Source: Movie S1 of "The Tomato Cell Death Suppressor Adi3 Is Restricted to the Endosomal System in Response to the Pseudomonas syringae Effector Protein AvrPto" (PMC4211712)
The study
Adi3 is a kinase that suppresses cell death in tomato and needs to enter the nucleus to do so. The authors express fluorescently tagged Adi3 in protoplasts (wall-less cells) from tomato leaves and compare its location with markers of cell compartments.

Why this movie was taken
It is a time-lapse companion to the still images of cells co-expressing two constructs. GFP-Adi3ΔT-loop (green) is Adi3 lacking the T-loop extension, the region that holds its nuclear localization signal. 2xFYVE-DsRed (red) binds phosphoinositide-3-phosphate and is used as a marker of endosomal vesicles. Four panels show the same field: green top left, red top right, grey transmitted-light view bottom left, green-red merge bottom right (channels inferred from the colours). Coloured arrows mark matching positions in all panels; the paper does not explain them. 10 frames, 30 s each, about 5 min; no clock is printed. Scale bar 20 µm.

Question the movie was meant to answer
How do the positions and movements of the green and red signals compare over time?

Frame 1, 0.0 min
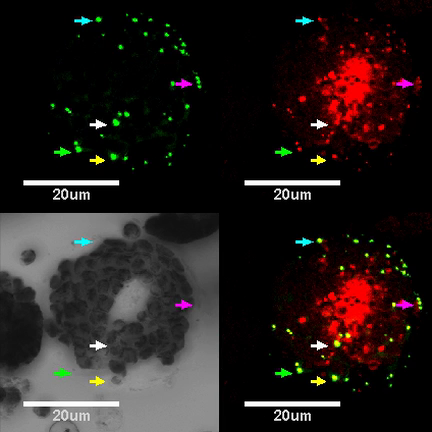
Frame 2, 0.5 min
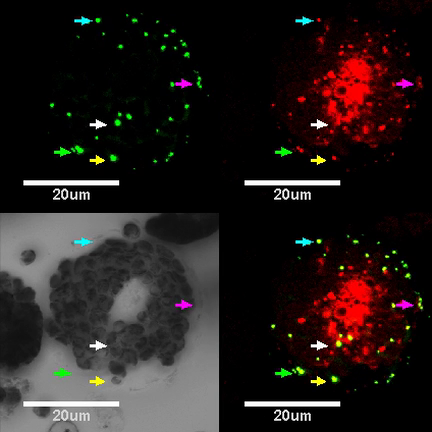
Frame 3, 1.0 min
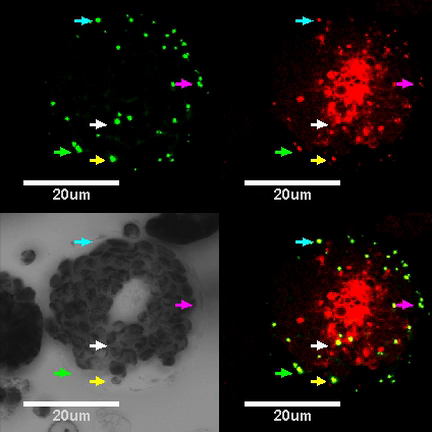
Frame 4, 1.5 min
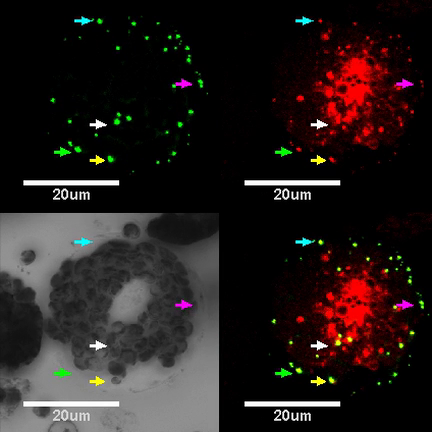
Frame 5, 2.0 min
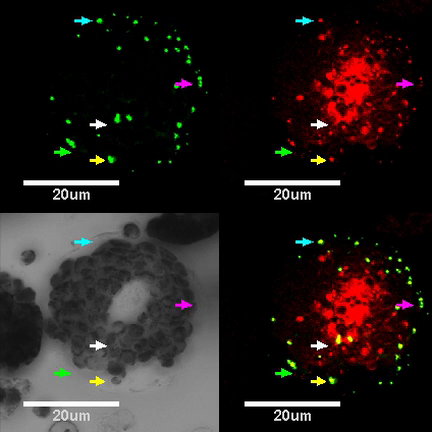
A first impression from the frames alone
Adi3ΔT-loop selects only some PI3P-reporter organelles, and the two classes do not visibly exchange Adi3 in 4.5 min. Seen: nearly all rim Adi3 bodies carry FYVE, but many FYVE bodies do not carry Adi3. The large one left of the mass stays Adi3-free in every frame. Inference: PI3P alone is not enough to place the truncated kinase. Adi3 could need a second factor such as a Rab, cargo or another lipid, could mark one maturation stage, or could be destroyed or quenched in the other class. GFP is quenched in acidic lumens more strongly than DsRed, so an Adi3-free body could be a late acidic compartment that has internalised Adi3.

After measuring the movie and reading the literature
Shortened Adi3 sits on only some endosomes
In one tomato leaf cell, 13 of 17 tracked inner bodies carrying an endosome marker stayed free of the shortened Adi3 kinase for as long as they were followed (3.5 to 5 minutes of a 5-minute movie); the paper already says that only some marked bodies carry it.

A kinase on endosomes could bind every membrane rich in PI3P or only some of them. This movie gives one cell in which to ask. Red 2xFYVE-DsRed reports PI3P; green is Adi3 without its T-loop extension. The tests that would settle the cause (single-label controls, wortmannin on this pair, Rab markers, an acid-stable tag, a second cell) are not available, so the mechanism stays open.

The Adi3-free half of the observation holds. The large red body left of the mass is green-free in 10 of 10 frames. Of red bodies followed for at least seven frames, 13 of 17 inner ones stayed free of green throughout and none stayed positive; at the rim 9 of 12 stayed positive and one stayed free. The remaining tracks are mixed by close neighbours or linking errors. The central mass is saturated and is left out. A higher display gain and the published still, which appears to show the same cell, agree.

The other two halves are weaker. Rim Adi3 bodies overlap red more than chance (70% against 24%), but red follows green so closely (Spearman 0.90) that bleed-through or body size could supply much of it. Persistent differences between bodies and a red smear near one cluster argue against bleed-through alone. As for exchange, eight tracks with low median green come close to Adi3 bodies, yet only two have clean readings before and after; neither gained lasting green. Green is clipped and fades. 'No visible exchange' is fair; a barrier is not shown.

The best reading is that the overexpressed reporter covers more membranes than Adi3 does, so Adi3 marks a subset (about 50%). Reporter aggregates or altered compartments are the main rival (about 35%). Acid quenching has no support here, and the authors infer that Adi3 faces the cytosol. That PI3P is insufficient, or that a second factor is needed, was not tested.

The core is already in the paper: Adi3 overlaps 'some of' the FYVE vesicles, and Fig 1C shows the FYVE-only body. Figs S6 and S7 show Adi3 mostly apart from SYP61 and SYP21, and the authors leave the compartment open. The nearest outside work that I opened shows PI3P sensors on several plant compartments and partial occupancy of endosomes by another protein. What remains is a count, a position and a few minutes of persistence, in one cell.

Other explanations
1. FYVE-only bodies are DsRed aggregates or reporter-altered compartments. For: saturated mass, bright nearly static large body. Against: a ring-shaped red body in Fig 1C looks membranous. About 35%; untested.
2. Acid quenching or degradation of GFP-Adi3. For: nothing in the movie. Against: the authors infer a cytosolic-face location with no membrane span; I found no body that clearly lost green while keeping red, but two rim tracks and one inner track show green then none. In a check the first rim one and the inner one look like separation of neighbours; the other rim one was judged a link switch from its one-frame spike. About 10%.
3. GFP bleed-through into red. It concerns the Adi3-positive half only and cannot make Adi3-free bodies. For: red follows green; dim Adi3 bodies lack red; peak red rises steeply with peak green (medians 6, 18, 38, 133 over four green bins); frame-to-frame changes correlate 0.56. Against: between-track residual SD 8.0 against 2.6 expected; red smear at the magenta cluster in frames 1-2; one green dot against a red string in Fig 1C. About 30% as main source of rim red.
4. Low green gain or clipping: under 5% for the large body.
5. Depth projection: can add false overlap but not remove green; under 5% for the Adi3-free class.

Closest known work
PMC4211712 (opened, source), nearest: states that Adi3ΔT-loop overlaps some FYVE vesicles and shows it in what looks like this cell. Left as new: the count, the inner-rim split and persistence over minutes, all in one cell.
PMC8395082 (opened, passages): PI3P sensors mark MVBs with a small TGN pool, and the PX sensor also the vacuole. Same: FYVE-type sensors are not limited to one compartment. Differs: Arabidopsis roots, no Adi3.
PMC4180857 (opened, passages): 2xFYVE-DsRed as late-endosome marker; GFP-RabA1d separate from it. Same reporter; differs: no overlap rather than a subset.
PMC5947987 (opened, passages): PUF2 puncta sometimes lack ARA6 but nearly all have ARA7. Same kind of partial occupancy; different proteins.
PMC7266335 (opened, passages): later Adi3 paper; repeats endosomal restriction, no FYVE subset found in the passages read.
PMC7814351 (not opened, abstract only): PI3P plus Rag GTPases recruit AP-5/SPG15; an animal precedent for two-factor recruitment.

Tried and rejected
Low green gain: rejected for the large body. Chance overlap as the whole cause of rim overlap: rejected by rotation. Bleed-through: tested four ways, unresolved because green saturates and colour is compressed. Exchange: tested at close encounters, too few clean cases (2) to support a barrier. First partner counts with shifted nulls mixed zones and were superseded. Median-based counts replaced by throughout-track counts.

